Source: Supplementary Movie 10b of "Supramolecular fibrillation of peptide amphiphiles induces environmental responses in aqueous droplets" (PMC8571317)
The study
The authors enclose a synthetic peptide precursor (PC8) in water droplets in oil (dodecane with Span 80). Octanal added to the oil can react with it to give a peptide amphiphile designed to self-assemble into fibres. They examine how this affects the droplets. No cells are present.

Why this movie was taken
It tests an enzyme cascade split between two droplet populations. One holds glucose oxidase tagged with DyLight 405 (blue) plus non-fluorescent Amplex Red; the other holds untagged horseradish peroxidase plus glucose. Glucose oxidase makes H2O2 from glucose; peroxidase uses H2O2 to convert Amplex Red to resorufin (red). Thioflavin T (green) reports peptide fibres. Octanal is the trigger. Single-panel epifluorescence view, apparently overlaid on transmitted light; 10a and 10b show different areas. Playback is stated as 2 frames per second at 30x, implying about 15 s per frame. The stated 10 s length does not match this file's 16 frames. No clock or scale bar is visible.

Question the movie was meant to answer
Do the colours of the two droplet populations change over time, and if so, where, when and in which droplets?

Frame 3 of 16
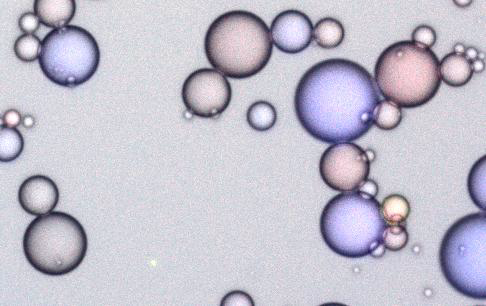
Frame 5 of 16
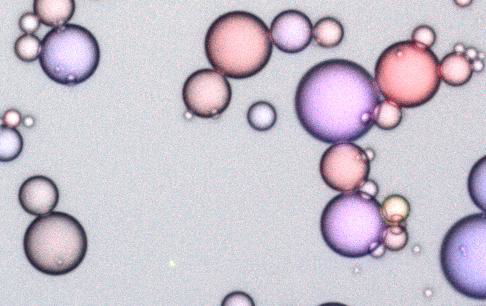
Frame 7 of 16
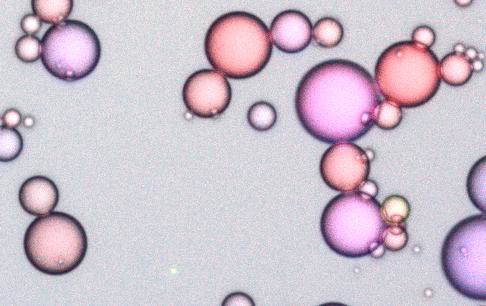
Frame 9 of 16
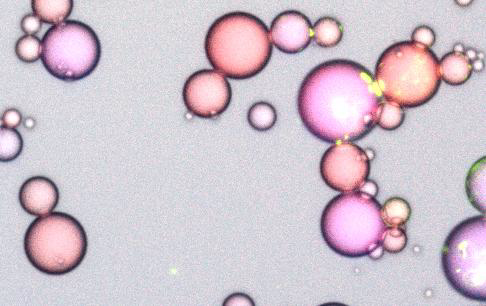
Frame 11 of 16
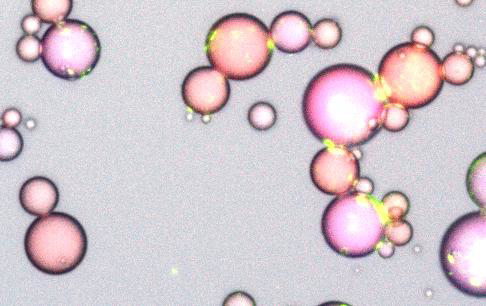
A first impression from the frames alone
Fibre onset sweeps across the field in spatial order, so 'distance from oxidase' is confounded with 'time of octanal arrival'. Seen: thioflavin T fibres first appear on the right-edge oxidase droplet (frame 8). They follow in the central cluster and on a contact at the near end of the upper chain (frame 9), on the large peroxidase droplet of that chain (frame 10), on the left oxidase droplet (mainly frame 11), and on the far-left pair (frame 12). Onset runs roughly right to left over about 60 s. Resorufin also rises centre first, then upper chain, then left, although the right-edge oxidase droplets lag. Inference: an octanal front entering from one side could set both clocks. The slow distant pair may then be late because octanal arrives late, not because oxidase is far away. The earlier notes read independent nucleation delays and proximity; this is a competing reading. Exceptions, such as the lower oxidase contact at frame 10, show that local nucleation adds scatter.

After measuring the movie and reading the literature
Fibres appear from right to left across droplets
Visible peptide fibres appear first in droplets on the right and about two minutes later on the left, probably because the trigger chemical spreads in from one side; this movie cannot cleanly separate that position effect from the effect of being near an oxidase droplet on how fast a droplet turns red.

What is untested comes first: nobody, in these movies, adds octanal from another side or premixes it, and the paper does not state the side of addition for the enzyme experiment. The order of events is measured; its cause is inferred.

The fibres do appear in spatial order. Thioflavin T onset was found in 22 of 24 tracked droplets, and in 156 of 175 pairs with different onsets the right-hand droplet went first. The right edge starts at frame 8, the centre at 9-10, the left oxidase droplet at 10-11 and the far-left pair at 12. Counting clusters rather than droplets, the trend holds (rho -0.94, six clusters, p=0.017); among the six oxidase droplets alone it is not significant. The paper's own figure implies 30 s per frame, so this takes about two minutes.

One-sided spread of octanal is the likely cause. The authors added octanal at the top right in Movie 2 and describe a diffusion-dependent reaction. I measured that order there, and a weaker one in Movie 10a. The front itself is therefore not new.

The consequence for the enzyme result is less clear. Supplementary Fig. 12c takes its contact droplets from the centre, top and right, and its labelled distant droplets from the far left. Position and contact are thus mixed. Among peroxidase droplets, those further right redden earlier in every one of 20 model variants, although the trend over eight clusters is not significant (rho -0.45, p=0.26) and Movie 10a does not establish it.

Is contact then unnecessary? The data do not say so. Two of three left droplets joined to the oxidase redden before the distant pair; both right-edge oxidase droplets form fibres first but redden late; and the paper's distant curve is lower rather than merely delayed. Yet the third left droplet is slow, and including it and using the inferred front direction shrinks the connection effect to -0.21+/-0.36 frame. My earlier, stronger estimate left that droplet out and is withdrawn. In Movie 10a an isolated-looking peroxidase droplet rises as early as connected ones, though less far.

I conclude that the sweep is real and ordinary for this system, and the confound is a fair criticism of a small comparison. Neither octanal arrival nor contact can be excluded as a cause of the slow distant pair. Only three unconnected peroxidase droplets are in view, connection was scored after seeing the data, red clips, and flat-field is unknown.

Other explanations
1. Octanal arrival alone sets both clocks: about 20%. For: along the front axis connection adds nothing clear in several fits, e.g. large droplets only -0.03+/-0.27 (n=7). Against: right-edge oxidase droplets redden late (2 of 2, but cut by the frame edge and with no peroxidase neighbour in view), and the distant pair's low amplitude. Octanal dose, rather than delay, could also lower amplitude; untested.
2. Connection to oxidase alone sets reddening, position being incidental: about 10%. Against: position term in all 20 variants.
3. Uneven illumination, droplet thickness or clipping makes central droplets look earlier in red: about 10% as the main source of the red position trend, not of fibre order. Background is slightly darker on the right; fluorescence flat-field is unknown. In unsaturated Movie 10a, half-rise for larger peroxidase droplets at x=22-226 was 2.0-2.4 frames with no clear gradient, against both a position trend there and a timing benefit of contact: the isolated-looking droplet at x=226 rose earliest of these (2.04), with lower amplitude (33 vs 57).
4. A gradient already present at frame 1: several central peroxidase droplets are slightly redder (R-G 6-10, vs 2-3 at left). This could be early octanal or exchange on mixing; cannot be separated.
5. Random nucleation gives the fibre order: about 5%. Against: cluster-level test and two repeats.

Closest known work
PMC8571317 (source, opened): same chemistry and the same kind of front in Movie 2 / Fig. 2d. What differs: it does not apply the front to the enzyme cascade or SI Fig. 12c.
PMC6658542 (opened, passages read): droplet arrays exposed to a chemical injected at one side change progressively along the diffusion direction after 2-5 min induction. Same principle, different droplets and chemistry, and an intended gradient.
PMC12934255 (opened, passages read): oxidase-peroxidase cascade with peptide fibres, both enzymes in one droplet; no two-population test.
PMC5196434 and PMC6778136 (abstracts only): no proximity effect for this enzyme pair in solution; small-molecule transfer between surfactant-stabilised droplets.
Left as new: only that the front is also visible in the cascade movie and overlaps the paper's contact/distant grouping.

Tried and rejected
Droplet size as cause of fibre order (-0.29, n.s.). Display step: only frame 1 to 2 shifts. Independent-droplet statistics: at cluster level the fibre sweep stays, the resorufin trend does not reach significance. Late red plateaus: clipped. One yellow droplet near (396,208) excluded from resorufin timing because red is saturated from the start.
My own first conclusion, that connection is a firm and larger effect than position, was withdrawn: it depended on leaving out one slow connected droplet and on using x rather than the front axis. Leave-one-cluster-out keeps the x-based connection term at -0.62 to -0.68 but the axis-based one at -0.11 to -0.54 with errors 0.38-0.48.

